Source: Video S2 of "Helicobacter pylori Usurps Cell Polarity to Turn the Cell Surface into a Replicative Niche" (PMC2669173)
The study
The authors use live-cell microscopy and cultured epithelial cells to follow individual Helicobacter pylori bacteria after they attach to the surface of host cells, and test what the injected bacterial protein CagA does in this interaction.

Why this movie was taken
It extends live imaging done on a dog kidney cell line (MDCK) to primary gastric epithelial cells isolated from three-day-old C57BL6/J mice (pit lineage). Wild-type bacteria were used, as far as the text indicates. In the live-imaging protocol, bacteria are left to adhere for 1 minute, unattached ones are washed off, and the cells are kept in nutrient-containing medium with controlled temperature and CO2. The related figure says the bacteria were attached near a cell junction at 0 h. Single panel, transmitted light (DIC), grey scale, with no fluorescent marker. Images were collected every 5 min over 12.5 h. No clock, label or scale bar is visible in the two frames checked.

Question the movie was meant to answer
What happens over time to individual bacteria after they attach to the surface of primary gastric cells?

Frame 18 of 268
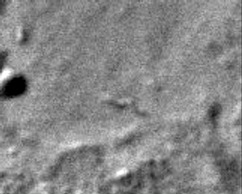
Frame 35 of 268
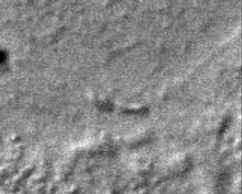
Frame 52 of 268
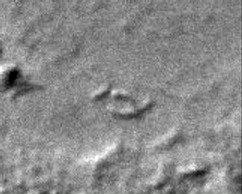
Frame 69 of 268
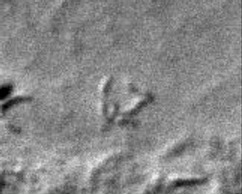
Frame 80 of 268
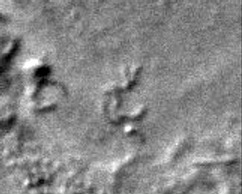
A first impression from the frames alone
A smooth refractile body loses size and definition as rod-like arms appear at its edge. Frames: the body is a large smooth ellipse at frames 12-19. Its edge is diffuse by frame 23, it is smaller and frayed by frames 42-52, and it bears slender bending arms at frames 61-76. By frames 95-98 it sits beside a chain of several rods. Inference: bacteria may be multiplying on, or emerging from, an extruded cell or cell fragment that shrinks meanwhile, perhaps using it as a nutrient source. The body is partly outside the field at frames 27-35, so the later body may not be the same object, and focus could alter its apparent size.

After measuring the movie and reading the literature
Bacteria appear on a drifting refractile particle
In one movie, a small refractile particle beside a growing Helicobacter colony changes in one step from a smooth oval to a smaller dark core with a one-sided fuzzy fringe, and a few rods, probably bacteria, later resolve on that side; why it changed, and whether the bacteria use it, is untested.

What cannot be tested comes first: the movie has no marker for membrane, DNA or death, no depth information and only one such body (1 in 1 movie; 0 of 3 other movies, two of which could not show it). The body's origin, its true volume and any feeding on it stay open.

Helicobacter pylori was filmed dividing on mouse gastric cells. Beside the main colony lies a smooth, strongly refractile body. The first reader saw it lose size and definition while rods appeared at its edge.

The rods and the change are there, but the change is a step. The deep-dark core covers about 355 px in frames 12-21 and falls from 329 to 167 px in the single interval between 21 and 22. Over 29 clean images of frames 37-79 there is no significant trend (p 0.17), with medians of 115 and 105 px. Something steadily consumed would be expected to keep dwindling as its colonists multiply.

Some real loss at the step is still possible. The core becomes smaller along both axes, and the outline at an intermediate threshold falls by about 29%. Only the faintest outline keeps its area, and it includes fringe and rods. Focus also affects the measurement: one focus jump at 42-44 briefly raises the core from 94 to 177 px. At frame 22, however, the blur is one-sided, the bright lobe stays saturated and the colony is not blurred, so uniform defocus is a poor sole cause.

Rods later resolve on the fringed side: two by 51-64, a third by 68-71, about four by 92-95, though fewer can be resolved at 86-88. I infer that one or a few bacteria landed on the body, or turned into view, around frame 22 and probably divided; recruitment is not excluded.

The body's dark lobe is 1-1.5 bacterial lengths, so it is not a whole cell. It moves relative to the cells. It is the same object throughout in all likelihood, although only a sliver shows in 33-34. Its 'entry' is partly field drift. The main colony multiplied without touching it, so no nutrient role is indicated.

The paper reports surface replication; Fig. 1C crops this body out. Pseudomonas on apoptotic bodies is the nearest published case. This is one modest example: probable bacteria on a particle, cause of its change unknown.

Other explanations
1. Purely optical (tilt, height or focus), rods attached from the start: about 20%. For: one-step change, level 30-level area, focus jump at 42-44 alters core area. Against: one-sided fringe, no common blur at 22; tilt of a rigid oval does not easily shrink both axes.
2. Real sudden loss: the body ruptures, deflates or sheds material at 22: about 15%. For: halved core in one step, smaller in both axes, 60-level area down. Against: no break seen; the fringe side later bears rods.
3. Body is itself a bacterial clump that unravels: about 5%. For: rods emerge, later merges with the colony. Against: smooth refractile outline at 12-21; compact core persists.
4. Progressive shrinkage of an extruded cell as bacteria consume or leave it: about 3%. Against: step then no significant trend, small size, colony grows without it.
5. Two different bodies: about 2%. Against: the step precedes the near-exit; a remnant stays in view.

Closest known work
Nearest: PMC5158079 (opened, passages): Pseudomonas aeruginosa attaches to extruded apoptotic cells and small apoptotic bodies on MDCK. Same: bacteria on possible cell debris on an epithelium. Differs: species, markers used, attachment by recruitment and later engulfment. Left as new: only one unmarked particle with H. pylori rods on it, followed over time.
PMC2669173 (opened): same movie; H. pylori replication on cell surfaces, no particle described in the parts read.
PMC4102597 (opened, passages): H. pylori accumulates near damaged gastric epithelium. Differs: injury site, no division tracked.
PMC3093365 (opened, keyword passages): H. pylori surface growth; extrusion only as an E-cadherin staining site.
PMC9535007, PMC2869327 (titles and abstract openings only): less close.

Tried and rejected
Gradual shrinkage: not seen, step at 21-22 then no significant trend. Uniform defocus as sole cause: disfavoured, not excluded. Repeated frames causing the step: no. Two bodies: unlikely. My first claim that the footprint was unchanged was narrowed: it holds only at the 30-level threshold, not at 60. Core areas from frame 84 on were not used for the trend because the tracker often picked another dark object. First drift script failed, rewritten; drift is approximate. No repeat in S1, S3 or S4.

